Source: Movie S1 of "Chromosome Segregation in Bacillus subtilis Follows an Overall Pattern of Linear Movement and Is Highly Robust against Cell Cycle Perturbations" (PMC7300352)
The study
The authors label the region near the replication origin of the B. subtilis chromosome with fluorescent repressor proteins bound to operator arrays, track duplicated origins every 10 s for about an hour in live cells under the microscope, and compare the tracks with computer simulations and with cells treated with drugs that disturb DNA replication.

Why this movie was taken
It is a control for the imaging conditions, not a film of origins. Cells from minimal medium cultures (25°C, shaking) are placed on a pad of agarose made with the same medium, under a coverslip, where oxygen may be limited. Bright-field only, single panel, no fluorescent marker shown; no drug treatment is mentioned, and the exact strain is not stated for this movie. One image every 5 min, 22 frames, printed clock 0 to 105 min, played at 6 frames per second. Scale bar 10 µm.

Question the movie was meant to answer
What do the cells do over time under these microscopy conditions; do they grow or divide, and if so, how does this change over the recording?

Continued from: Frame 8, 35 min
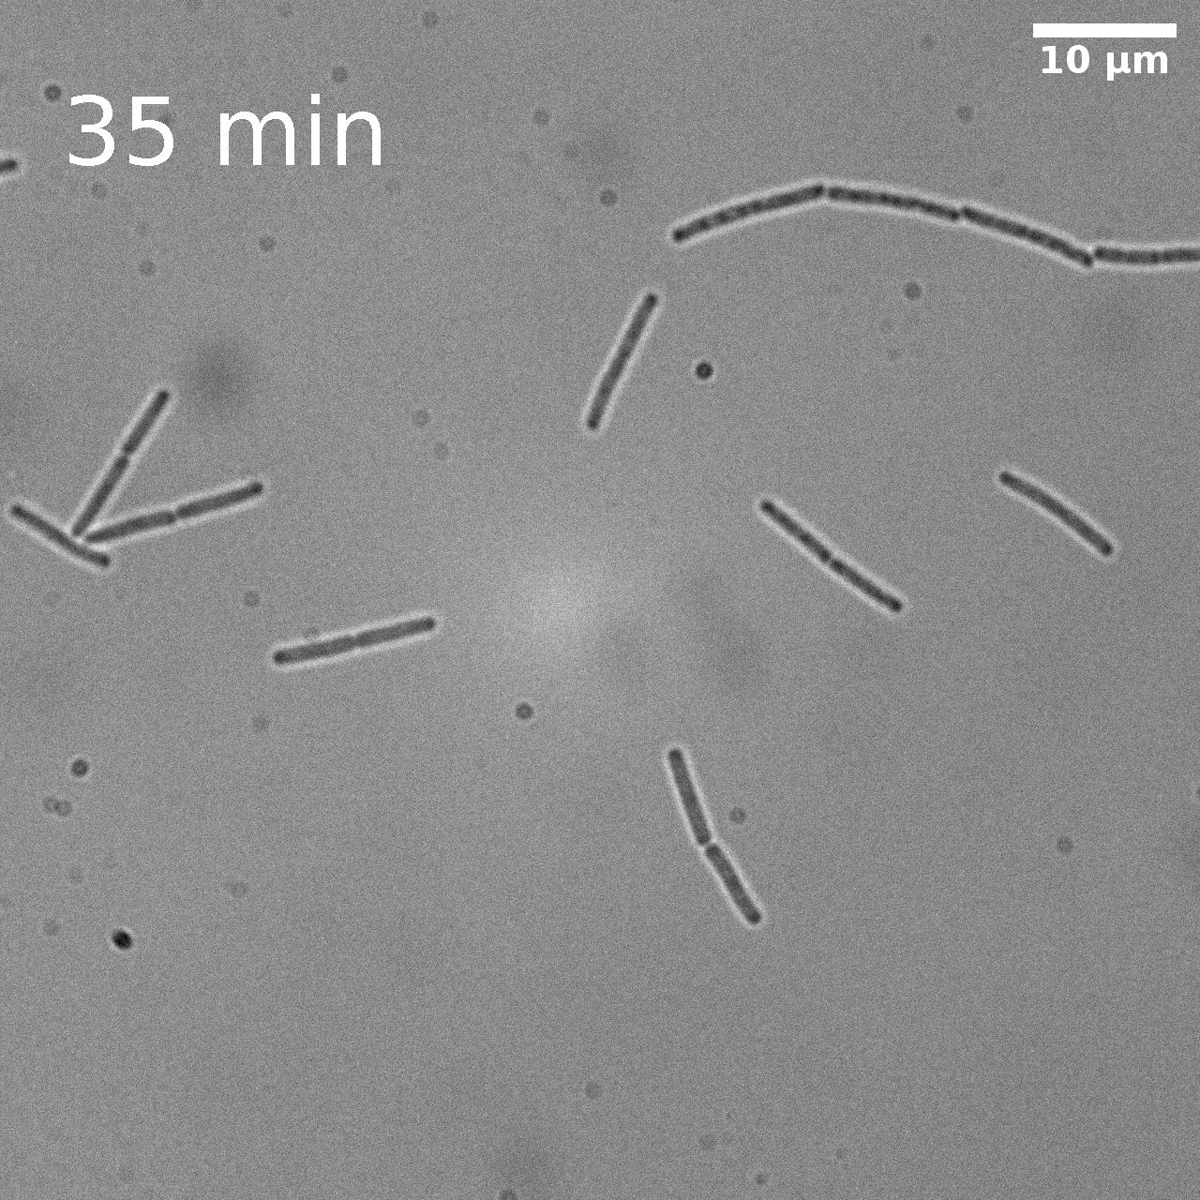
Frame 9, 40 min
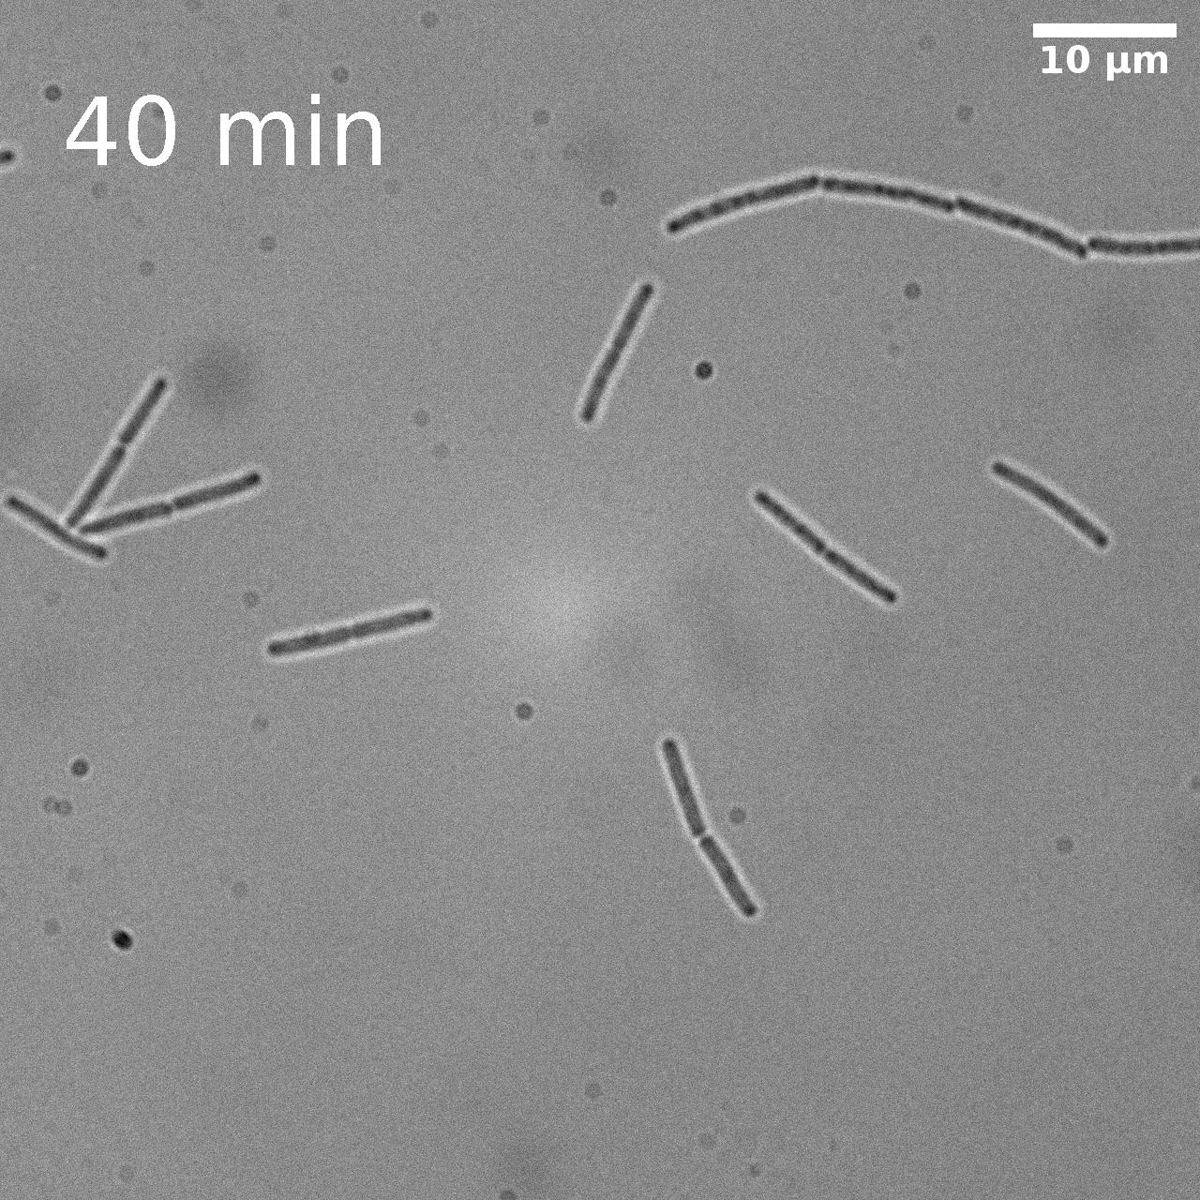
The evenly textured cells continue to lengthen slowly, so side-wall synthesis probably persists at 40 min under the coverslip. The two lone rods, the cluster's single rod, the lower pair and the pair between it and the cluster each gain roughly 1.5 to 2% at unchanged width. Each increment is close to measurement error, but their shared direction fits a doubling time of a few hours, with no clear slowdown. If oxygen is limiting, it has not yet visibly halted elongation.

The chain's complete units and the central pair still do not lengthen beyond measurement error, so slow or arrested growth remains the best description of both.

No sisters part and no new septum is convincing. The clefts in the clustered and lower pairs persist with the sisters still aligned end to end, consistent with septa whose shared wall has not been fully cut, so elongation is proceeding without visible separation.

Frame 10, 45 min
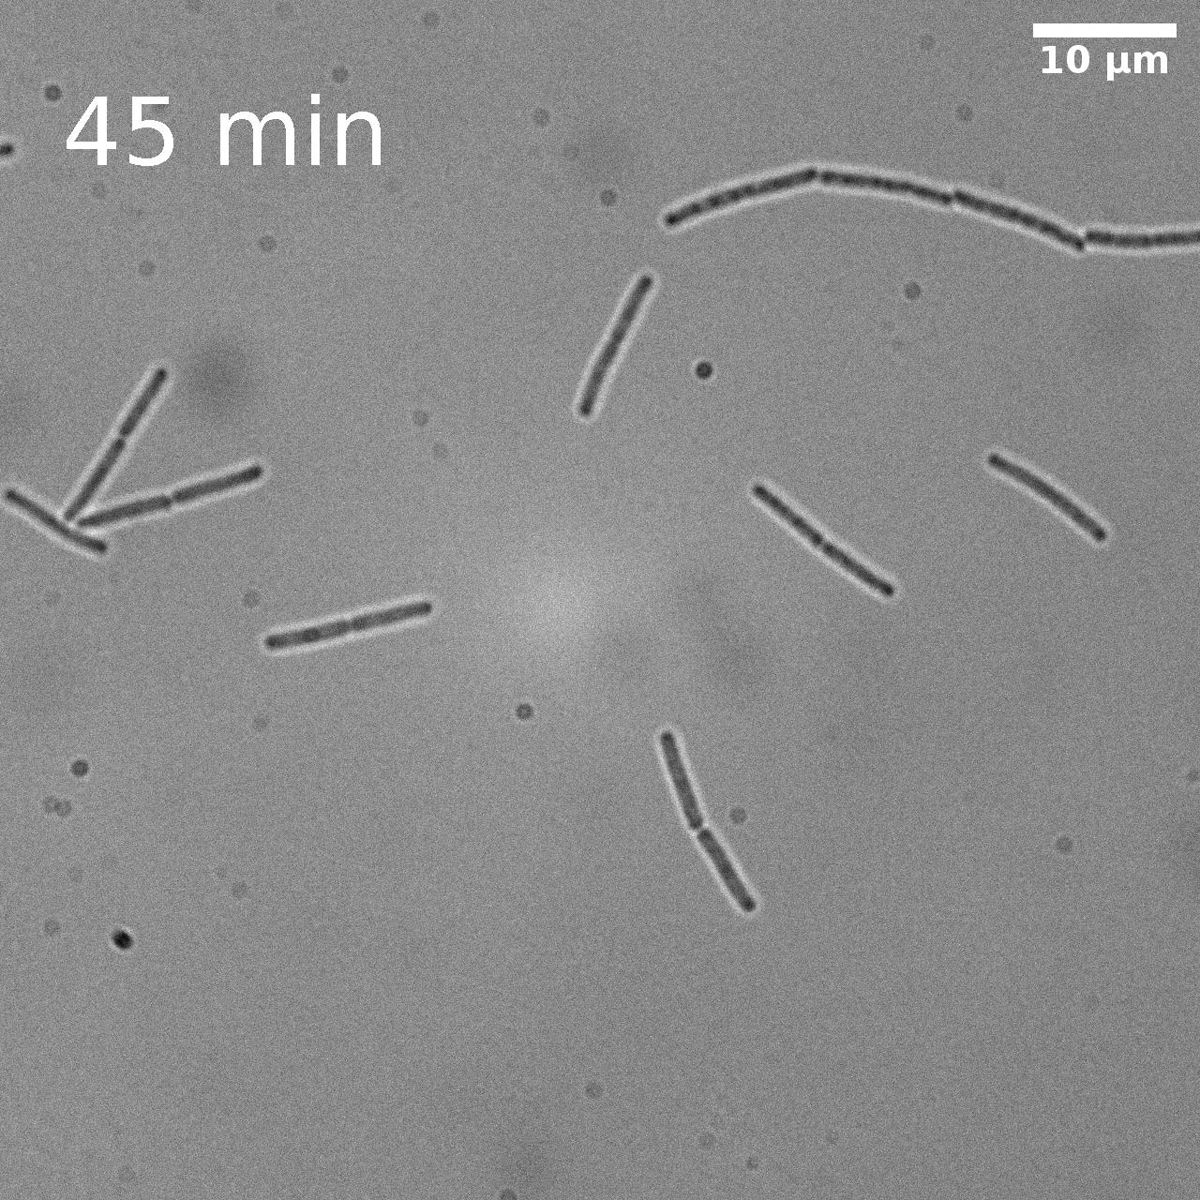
The growing cells are still elongating at 45 min, so side-wall synthesis probably continues despite any oxygen limitation under the coverslip. The cluster's cells, the lone rods and the lower and neighbouring pairs each add roughly 1.5 to 3% in 5 min at unchanged width, with no slowdown from their earlier pace.

The chain's complete units and the central pair show no measurable lengthening. The chain's third and fourth units have nevertheless shifted sideways at their junction: their facing poles are now about 0.55 µm out of line, against 0.3 µm at the start. Their end walls are probably no longer joined across the full width, so the link can act as a hinge.

The pair beside the cluster shows a crisper mid-cell cleft. Only about two thirds of the cell's contrast remains there, down from nearly nine tenths at the start, while the central pair's cleft has not deepened. This supports slow progress of constriction or septal splitting in a growing cell. No sisters part completely, so separation still lags behind elongation, probably because the shared septal wall remains partly uncut.

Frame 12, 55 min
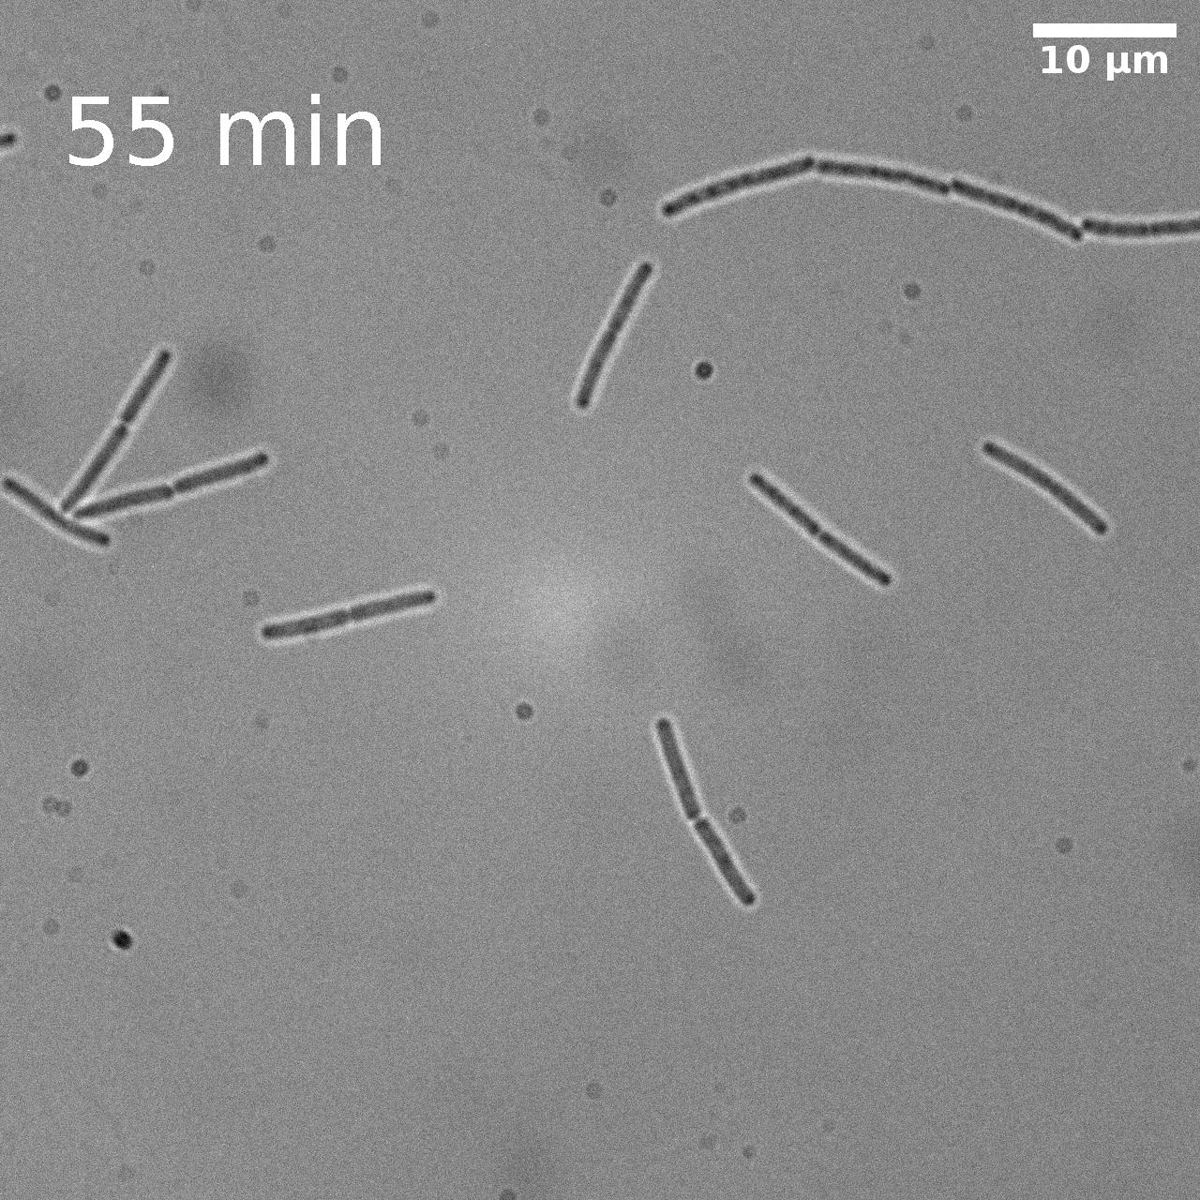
The evenly textured cells are elongating unmistakably at 55 min, so side-wall synthesis is still running under the coverslip. Over 10 min, the cluster's single rod and two attached pairs lengthen by roughly 5 to 6%, and the lone rods and the lower and neighbouring pairs by about 4 to 5%, all at unchanged width. This implies a doubling time of roughly 2 to 3 h, against 4 to 5 h for most of these cells in the first half hour, so growth appears to be speeding up. In the cluster's steeper pair, both sisters lengthen similarly, so each remains growth-competent while still attached.

The chain's complete units and the central pair again gain less than 1%, widening their contrast with nearby growing cells. A shared oxygen limit alone still explains this poorly; individual history or damage is possible.

The pair beside the cluster has a slightly deeper cleft, supporting a real septum. No growing sisters part, and no new septum is convincing.

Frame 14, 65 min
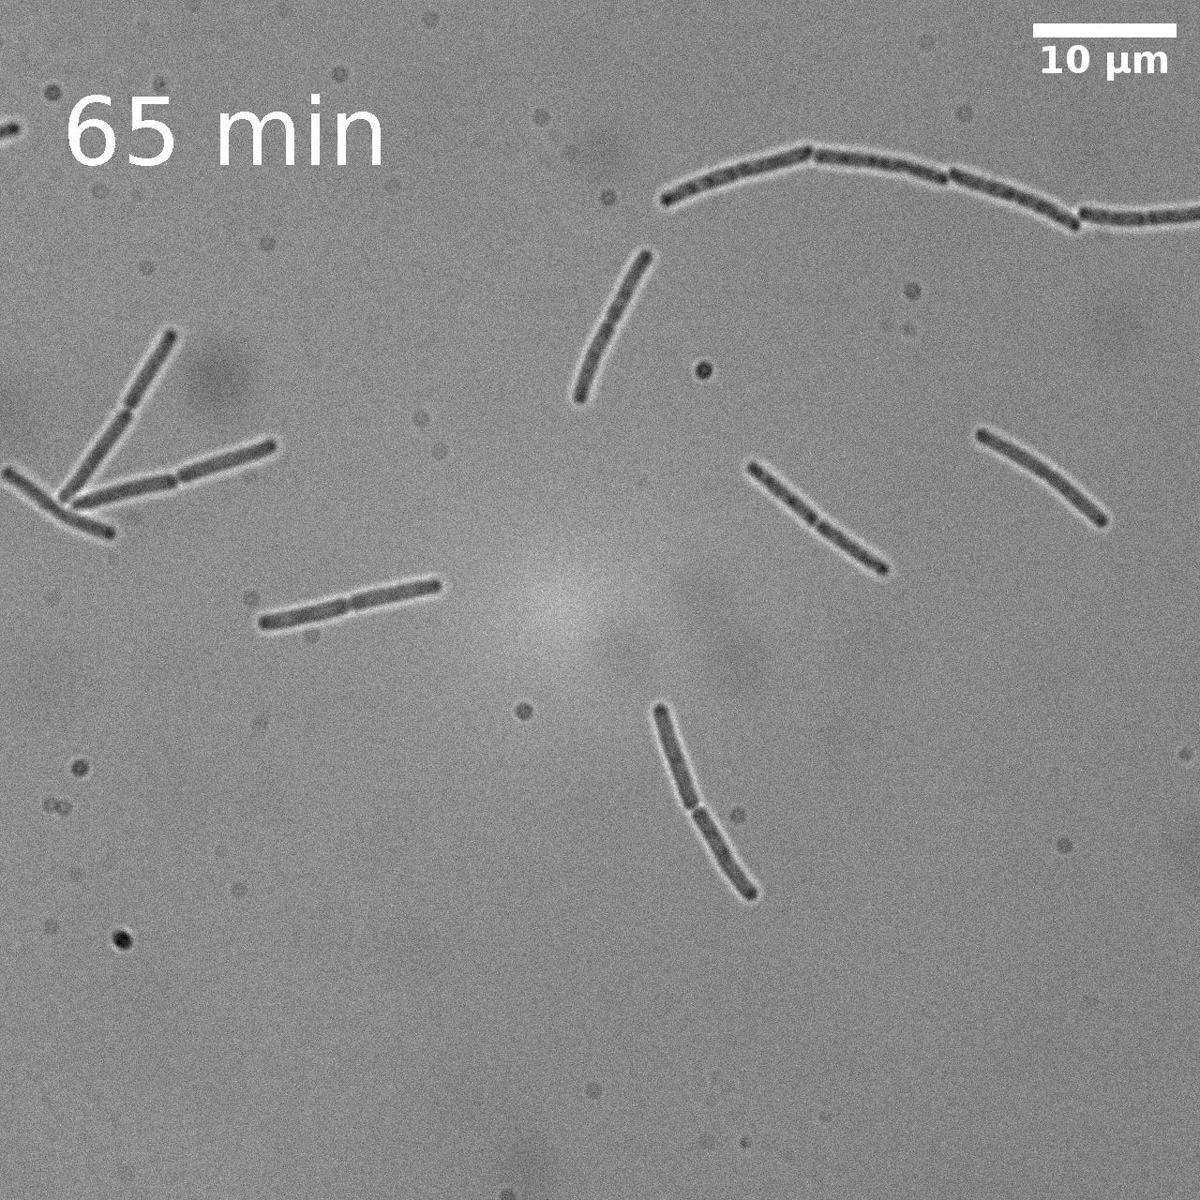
The growing cells keep elongating at least as fast as before, so at 65 min wall synthesis, and the metabolism that supports it, shows no sign of oxygen-imposed slowdown. Over 10 min the cluster's cells lengthen by roughly 5 to 7%, the lone rods by 5 to 6%, and the lower and neighbouring pairs by about 5%, all at steady width. This implies a doubling time of about 2 to 2.5 h. The gains are about twice those of the first half hour in every growing unit, more than measurement error, perhaps because the cells are recovering from transfer to the pad.

The chain's complete units and the central pair still do not measurably lengthen. The facing poles of the chain's third and fourth units keep sliding out of line, now by about 0.8 µm, so those cells are turning about a partial link even though they are not growing.

No growing sisters part. The lone rod nearest the chain has a faint pale mid-cell mark, a possible division site, but there is no clear constriction. Elongation without completed separation is producing longer linked pairs.

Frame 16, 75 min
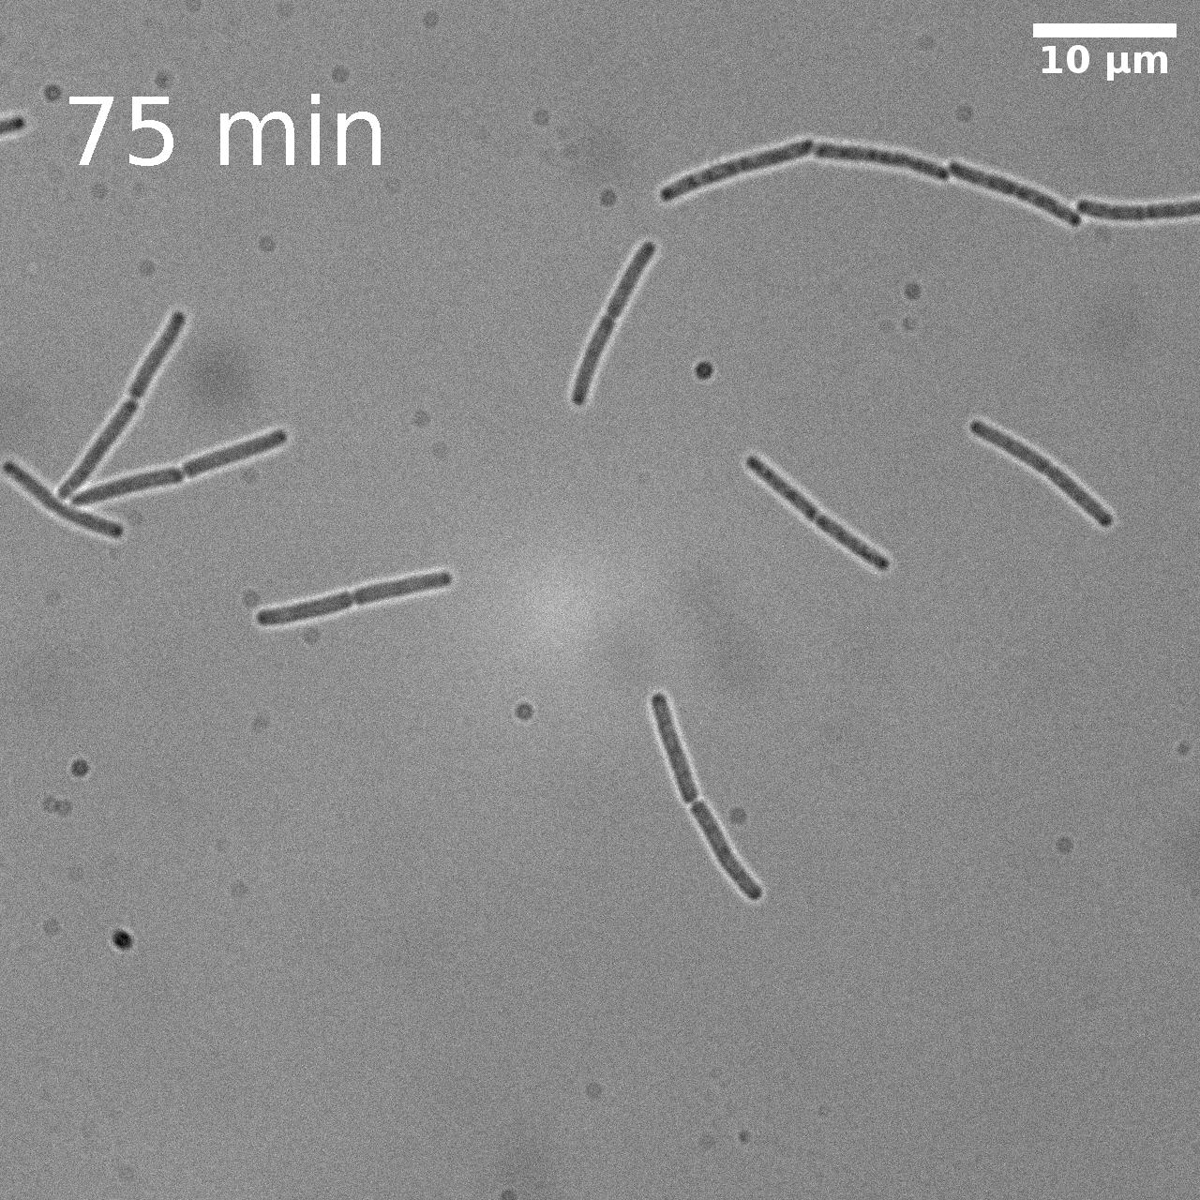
The growing cells keep elongating at least as fast as before, so wall synthesis shows no sign of running short of oxygen or nutrients at 75 min. Over 10 min, the cluster's cells, the neighbouring and lower pairs and both lone rods each lengthen by roughly 5 to 8% at steady width. This implies a doubling time of about 2 h, within the range estimated at 65 min or slightly faster.

The lone rod nearest the chain now has a clearer mid-cell break where the pale mark was, and it persists through the interval. This makes a septum there more likely and suggests that division continues along with growth, although bright-field cannot show whether the septum is closed. The other lone rod shows at most a hint of a mid-cell mark.

The lower pair's lower sister, straight until about 50 min, now bends by about 10° near its middle as it grows, with no neighbour touching it.

The central pair and the chain's complete units do not lengthen. The facing poles of the chain's third and fourth units are now about 0.9 µm out of line, yet remain about 1 µm apart. No growing sisters part.

